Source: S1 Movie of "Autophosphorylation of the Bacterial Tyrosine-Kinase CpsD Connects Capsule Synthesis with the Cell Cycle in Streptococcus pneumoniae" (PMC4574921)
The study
The authors use mutants and fluorescent fusions in the encapsulated serotype 2 strain D39 to ask what CpsD, a bacterial tyrosine-kinase that regulates capsule production, does in the cell, and whether its phosphorylation matters for capsule production and the cell cycle.

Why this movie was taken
Bacterial tyrosine-kinases had been grouped by sequence in the same superfamily as ParA-like proteins, which work with the chromosome partitioning protein ParB. The authors therefore filmed both proteins in the same living cells. The cells are wild-type apart from the two fusions: ParB-sfGFP (green; ParB binds parS sites near the chromosome's replication origin) and CpsD-RFP (red), overlaid on phase contrast (gray). Cells grow on C+Y agarose at 37°C. Single panel; one image every 5 min; the printed clock runs from 00:00 to 00:40, read as hours:minutes given that interval. Scale bar 2 µm.

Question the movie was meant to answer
Where are CpsD and ParB in the cell, and how do their positions relate to each other over time as cells grow and divide?

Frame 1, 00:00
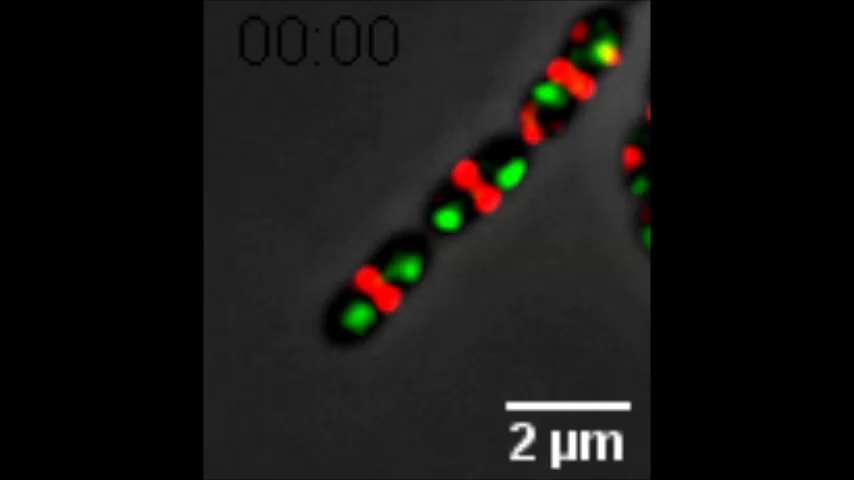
These are encapsulated pneumococci, ovoid cells that build their wall mainly at midcell, divide there in successive parallel planes and so can remain joined in short chains. CpsD is a cytoplasmic tyrosine-kinase that works with a membrane partner, CpsC, and is known to concentrate at the division site, where it helps couple capsule synthesis to wall growth. ParB binds parS sites near the replication origin, so each ParB focus reports an origin region, or several lying too close to resolve. CpsD's kinship to ParA-like proteins raises the question of whether it tracks the origins or only the division machinery.

At the start, the two lower cells of the chain have already separated their origins: one ParB focus sits in each half, with CpsD across the equator between them. CpsD's two bright lobes joined by a thinner bridge fit a membrane-associated ring seen edge-on. In these cells the two proteins occupy distinct places. The upper cell has the same midcell band, plus weaker CpsD in both halves, one patch overlapping ParB. It may be further along, with CpsD assembling at the daughters' future division sites, though the patch near the neighbouring cell could be left from the previous division. One frame cannot decide.

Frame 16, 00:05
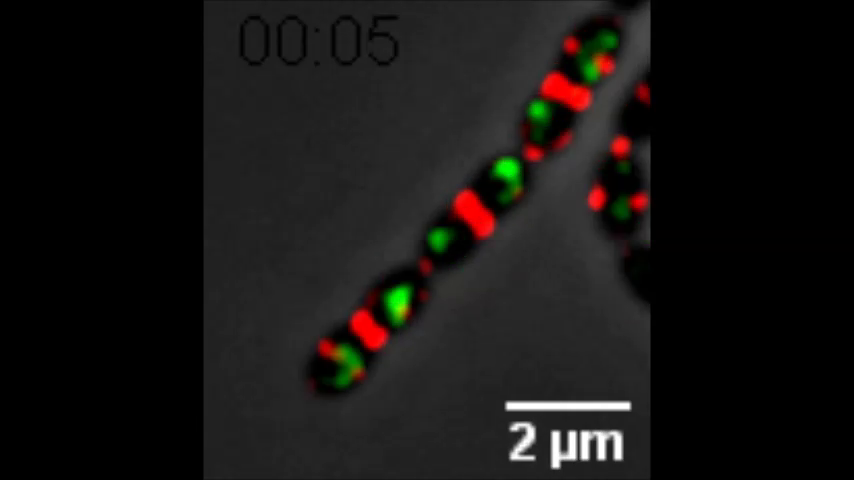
The cells are starting to assemble CpsD at their daughters' future division sites while the present midcell sites still hold most of it. In the lowest cell, the midcell band has shortened across the cell from about 0.9 to 0.7 µm, fitting constriction. A pair of CpsD spots has appeared on opposite sides of its outer half, as expected for a young ring seen edge-on, and ParB there has changed from a compact focus to an arc reaching toward both spots. Its inner half also has a new CpsD spot, at the edge of a single broad ParB mass. In the far half of the upper cell, ParB now has two parts along the cell's axis, with paired CpsD spots between them, which favours a new equatorial site. Its patch beside the neighbouring cell stays near the pole and weakens, more like a remnant.

Origins are probably duplicating or moving apart where CpsD is arriving, but the order differs between cells. In the lowest cell CpsD is already visible while ParB is still one unresolved mass in each half, whereas the middle cell's stretched ParB has only a trace of CpsD beside it. Five-minute sampling and blur cannot establish order or direct contact.

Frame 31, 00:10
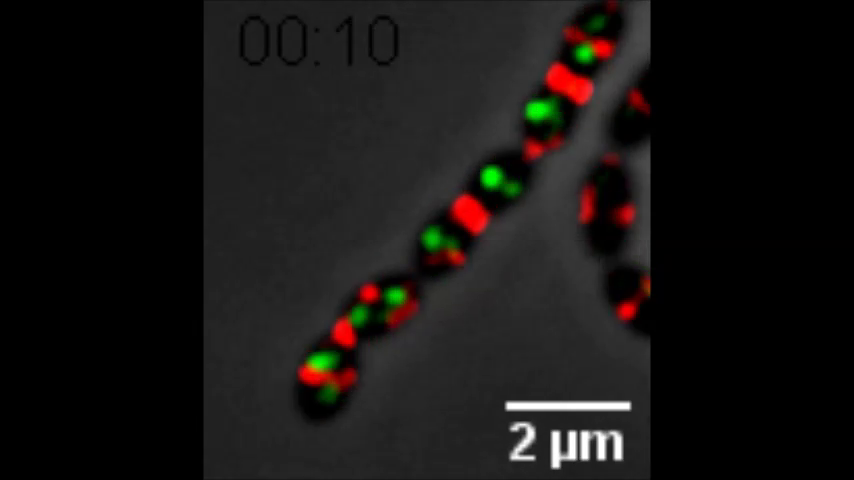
The lowest cell is finishing division while its daughters already build their next sites. CpsD's two-lobed band has collapsed into one compact spot at a deeper pinch, as expected for a ring closing with the septum. In both daughters CpsD has strengthened, forming a band in the outer one and unequal patches on opposite flanks of the other. ParB has now resolved into two foci on either side of these sites, about 0.5 and 0.7 µm apart, so CpsD is assembling between separating origins rather than travelling with them. CpsD probably relocates from the old ring, though new protein could contribute.

The middle cell is earlier: its CpsD band has narrowed, consistent with constriction. ParB is now paired in both halves, with each pair lying nearly across the cell, but CpsD has appeared beside only one pair. The other has no detectable CpsD, and the faint trace beside it five minutes ago has gone. Origins can therefore part where no CpsD ring is visible, whereas in the lowest daughters CpsD was visible before ParB had resolved, so there is no fixed order yet. In the upper cell, the supposed remnant persists on both flanks, so a young ring is again possible there.

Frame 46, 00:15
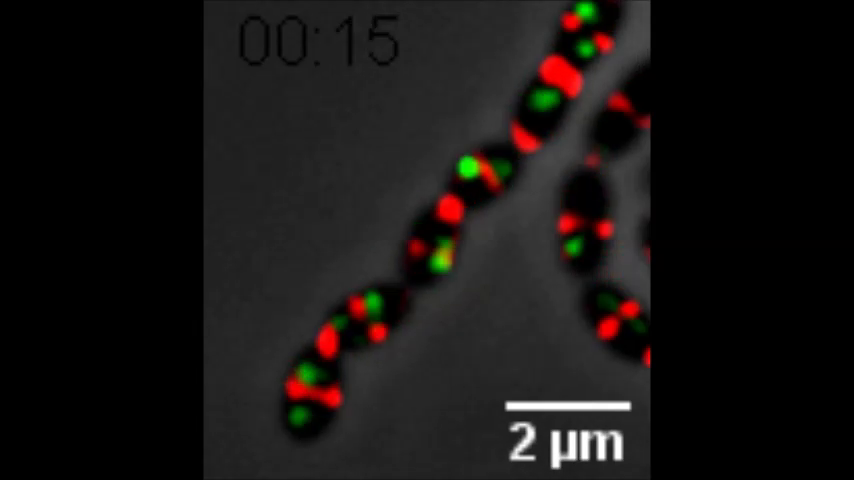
The middle cell has nearly closed its ring and is starting the next one between origins that had already moved apart. Its midcell CpsD band has shrunk from about 0.7 to 0.5 µm across, now a compact spot at a deepening pinch. In the half that had paired ParB but no clear CpsD, CpsD now forms a band almost straight across the cell, between the two foci. Those foci have gone from about 0.4 to 0.6 µm apart, and the line joining them has swung from nearly crosswise to oblique. In this half, origin separation became visible before a stable CpsD site, although the lowest cell's halves had CpsD before ParB resolved into two, so this is not a general rule. In its other half, CpsD sits on opposite flanks and ParB stretches past one spot, where they overlap over nearly half the ParB area; blur could produce this without binding.

In the lowest pair, the young rings have matured. The outer one is now a two-lobed band between ParB foci, and the other has two compact flank spots. The old septum still keeps bright CpsD, so transfer is gradual or new protein contributes.

In the upper cell, the lower CpsD patch has brightened into a crescent at the pole beside single-focus ParB, which argues against a young ring there and also against a simply fading remnant.

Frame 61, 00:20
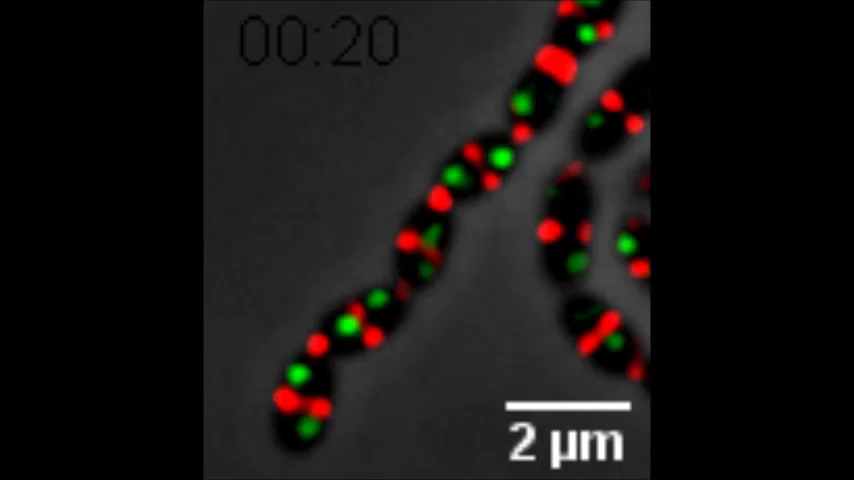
In both halves of the middle cell, the daughters now have young division sites between separated origins. In the half nearer the upper cell, the CpsD band that crossed the cell has become two spots on opposite flanks, as expected for a ring seen edge-on, while the ParB foci have moved from about 0.6 to 0.85 µm apart and lie close to the cell's long axis. In the other half, ParB barely overlaps CpsD: it has two parts, about 0.6 µm apart, on either side of a strong CpsD spot with a thin extension across the cell. The shared area has fallen from nearly half of the ParB signal to about a tenth, arguing against lasting association.

The lowest daughters keep this arrangement. Their old septum still holds a compact, bright CpsD spot, so new sites mature before the old one empties.

In the upper cell, the polar crescent has condensed to a spot at the junction, which favours CpsD retained at an old septum. The half beside it still has one main ParB focus and only a trace of flank CpsD, whereas the far half has had a CpsD site between two ParB parts since 00:05. The two halves of one cell are therefore far out of step.

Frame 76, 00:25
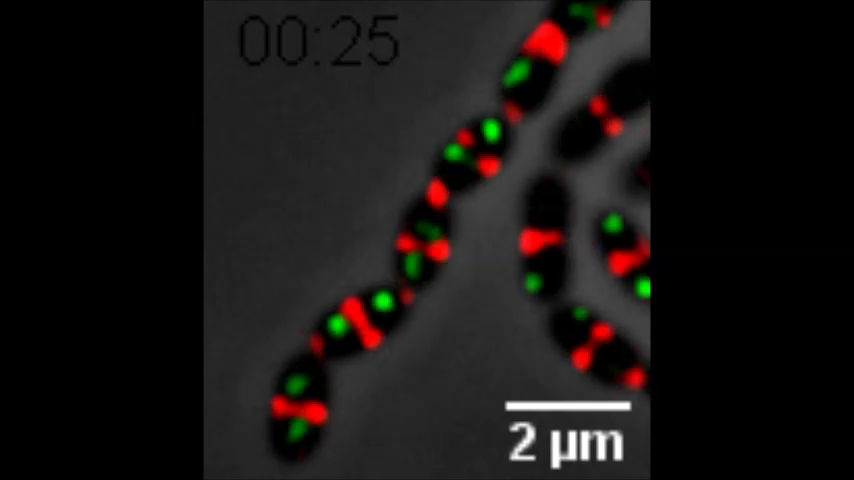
The lowest daughters now hold far more CpsD at their own division sites than at the septum between them. That old septum, bright five minutes ago, has only a faint spot, about a third of its earlier signal, while the inner daughter's separate patches have joined into a continuous band across its equator. This fits CpsD relocating as the old septum closes, although focus, or turnover plus new synthesis, could give the same drop, and one time point cannot show that the handover is complete. The same daughter's ParB foci have moved from about 0.65 to 0.85 µm apart, and the one that touched CpsD is now clear of it, so that contact was temporary too. Origin separation is not steady elsewhere: the foci came closer in the outermost daughter (about 0.9 to 0.7 µm) and in the middle cell's upper daughter (about 0.85 to 0.7 µm), perhaps because cells tilt or origins still move locally.

The middle cell lags: its old septum remains bright, even though both halves keep young CpsD sites between separated origins.

In the upper cell, the lower half's ParB has stretched and its trace of flank CpsD has gone, probably an origin starting to separate before a ring forms. Its junction spot has dimmed, as expected for an old septum. Missing ParB in neighbouring cells is probably a focus effect.

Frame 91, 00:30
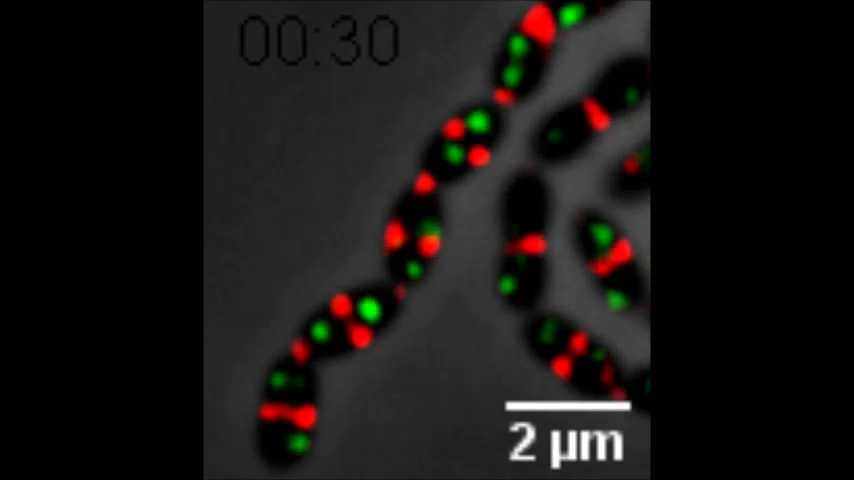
The lower half of the upper cell is separating its origins with no new division site visible between them. Its ParB, which had stretched, is now two foci about 0.5 µm apart along the cell's axis, with no detectable CpsD between them. The upper half of the middle cell had paired ParB without CpsD in the same way, but the lowest cell's halves had CpsD before ParB resolved, so origin separation does not always come first. Weak CpsD could also escape detection. The far half of this upper cell has had its CpsD site since the start, so the two halves run about half an hour apart.

Where CpsD sites already exist, they stay at the equator while origins move on: in the outermost daughter, ParB foci went from about 0.7 to 1.1 µm apart across a CpsD band that stayed between them. In both daughters of the middle cell, CpsD is now strong on both flanks, while their shared old septum has shrunk, fitting gradual transfer. ParB again overlaps one flank spot in the lower daughter, so contact recurs but is not maintained.

The old-septum spots beside the upper cell and between the lowest daughters, dim five minutes ago, are brighter again. CpsD loss from old septa is therefore not steady, or the septa shifted in focus.

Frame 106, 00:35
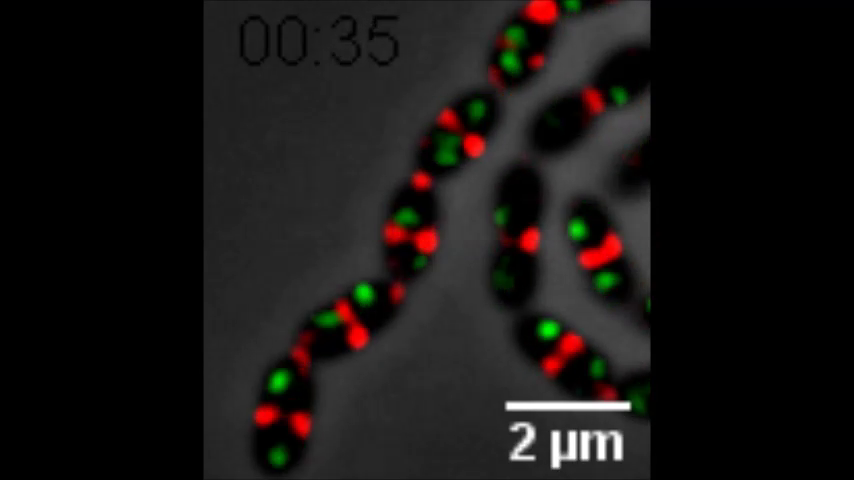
The upper cell's lower half is now building its next division site, after its origins had separated. At 00:30 it had two ParB foci with no clear CpsD between them. CpsD now forms a small spot on one flank and a fainter trace on the opposite side, level with the gap between the foci, as expected for a very young ring. This repeats the order seen in the middle cell's upper half but not that in the lowest cell, where CpsD came into view before ParB had split. Origin separation can thus precede detectable CpsD assembly without being shown to be a requirement. In other work on pneumococci, a regulator brought by the division ring reaches midcell first, and replication and origin separation follow [PMC8387234].

The junction spot beside this half has faded to a streak, consistent with relocation from the old septum. The lowest daughters' old septum has also dimmed and spread, while the middle cell's remains bright.

In the middle cell's lower daughter, ParB has again left the CpsD it touched, and the two flank spots are joined by a bridge. The outermost daughter's origins are now about 1.25 µm apart across stationary midcell CpsD. Other daughters' spacings fluctuate, so separation is not smooth.

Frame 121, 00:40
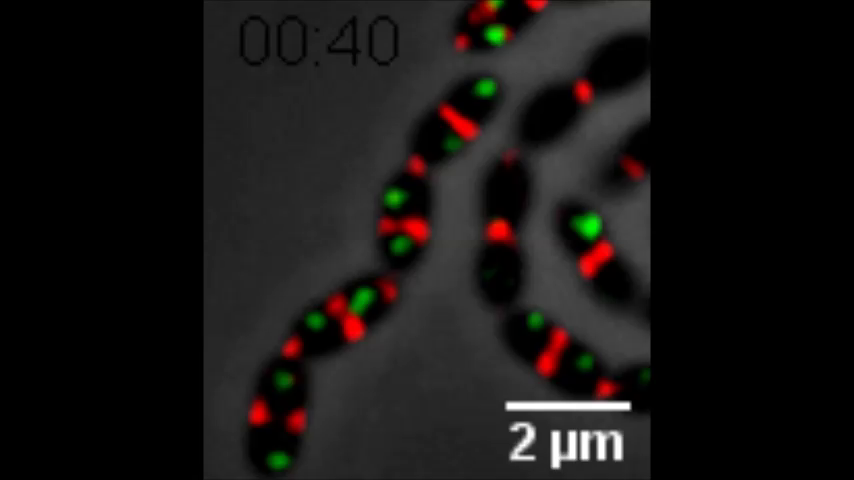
The chain has broken: the upper cell and the middle cell's upper daughter, adjoining at 00:35, now lie about 0.4 µm apart. The peptidoglycan hydrolase LytB is known to separate pneumococcal daughter cells [PMC4633669], and growth of the bent chain may have helped pull them apart. CpsD remains as a spot on the upper cell's new pole, while the facing pole of the other cell has none, so it can outlast the septum itself and stay on one side. The upper cell has turned and partly left view, but its young site has held: CpsD patches sit on opposite flanks, about halfway between the new pole and the old midcell band, with two ParB foci around them, one touching the CpsD.

In the middle cell's upper daughter, CpsD has become a continuous band across midcell while origins moved from about 0.85 to 1.05 µm apart. Its old septum has dimmed, fitting gradual handover, though the lowest pair's is compact again. CpsD is fainter at the lowest daughters' equators too, so bleaching or focus may share in the dimming. The outermost daughter's origins reach about 1.3 µm apart, around unmoved CpsD. In the inner daughter, stretched ParB comes close to CpsD with hardly any overlap. Overall, CpsD follows successive division sites and ParB the segregating origins, with contact mostly while a site is young.

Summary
Pneumococci divide at midcell, and each daughter starts its own division site at its equator before the old septum is finished. Here, CpsD followed these successive sites, while ParB reported the replication origins moving apart on either side. The cells kept growing: the lowest pair went from about 1.7 to 3.1 µm² in 40 min. At 00:00 the two lower cells had CpsD across midcell and one ParB focus in each half. By 00:05–00:10, CpsD appeared as flank spots or bands at daughter equators, and the lowest cell's old band collapsed as its septum closed. The middle cell's band shrank to a spot at 00:15, and its daughters had clear young sites by 00:20. Origins then separated around equatorial CpsD, with setbacks: in the outermost daughter, foci went from about 0.5 µm apart at 00:10 to 0.9 at 00:20, 0.7 at 00:25 and 1.3 µm at 00:40. Old septa lost CpsD slowly and irregularly, suggesting gradual relocation, although new synthesis, bleaching and focus remain possible. The upper cell's halves were out of step: its far half had a CpsD site from the start, but the other separated its origins only by 00:30, gained faint CpsD at 00:35 and kept it at 00:40, when the chain had broken beside it.

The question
CpsD sits at current, future and recently used division sites. ParB mostly sits in two foci flanking the current site, one in each prospective daughter. When the next cycle starts, ParB splits or stretches around each daughter's equator and CpsD appears between the foci. Frames 00:00, 00:10, 00:20 and 00:40 show this best. Overlap is greatest while a site is young and the origins are still close (about 20% of ParB area in the lowest daughters at 00:05, nearly half in one middle daughter at 00:15), and almost gone from the lowest and middle daughters by 00:35–00:40, apart from one recurrence at 00:30. The movie answers the positional question clearly for the main chain, but the timing only partly: five-minute sampling, focus and resolution limit the order of events. It cannot show or exclude binding, or whether CpsD influences origin movement, without mutants. Elsewhere, a phosphorylation-site CpsD mutant had nucleoid defects, but another serotype 2 background did not show the link [PMC10233549].

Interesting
1. There was no fixed order between origin separation and CpsD arrival. Paired ParB lacked detectable CpsD in one half of the middle cell (00:10) and of the upper cell (00:30), and CpsD followed five minutes later. In both halves of the lowest cell (00:05) and the upper cell's far half (00:00), CpsD was visible while ParB was still one mass. The two events may share a clock rather than one licensing the other; in other work a Z-ring-recruited regulator reaches midcell before origins separate [PMC8387234]. Confidence is moderate that order varies at this resolution. Faster imaging with FtsZ or MapZ labelled, and blocked replication initiation, would test this.

2. The middle cell's upper ParB pair lay largely across the cell at 00:10 (about 75° to its axis), obliquely at 00:15 and near its axis by 00:20 (about 20°). Origins may first part without strict direction and then align as the cell elongates. Confidence is low to moderate, because cells can roll. Three-dimensional tracking of labelled origins, with and without ParB or SMC, could test it.

3. CpsD can outlast the septum: the upper cell kept a spot at its new pole after separation, and the facing pole had none. The middle cell's septal spot persisted from 00:15 to 00:40 but kept shrinking, so slow final constriction could explain that one. CpsD might support late capsule coverage of new poles, or simply be slow to leave. Persistence at one pole is fairly certain, function is not. Photobleaching or photoconversion, with new-capsule labelling, could distinguish these.

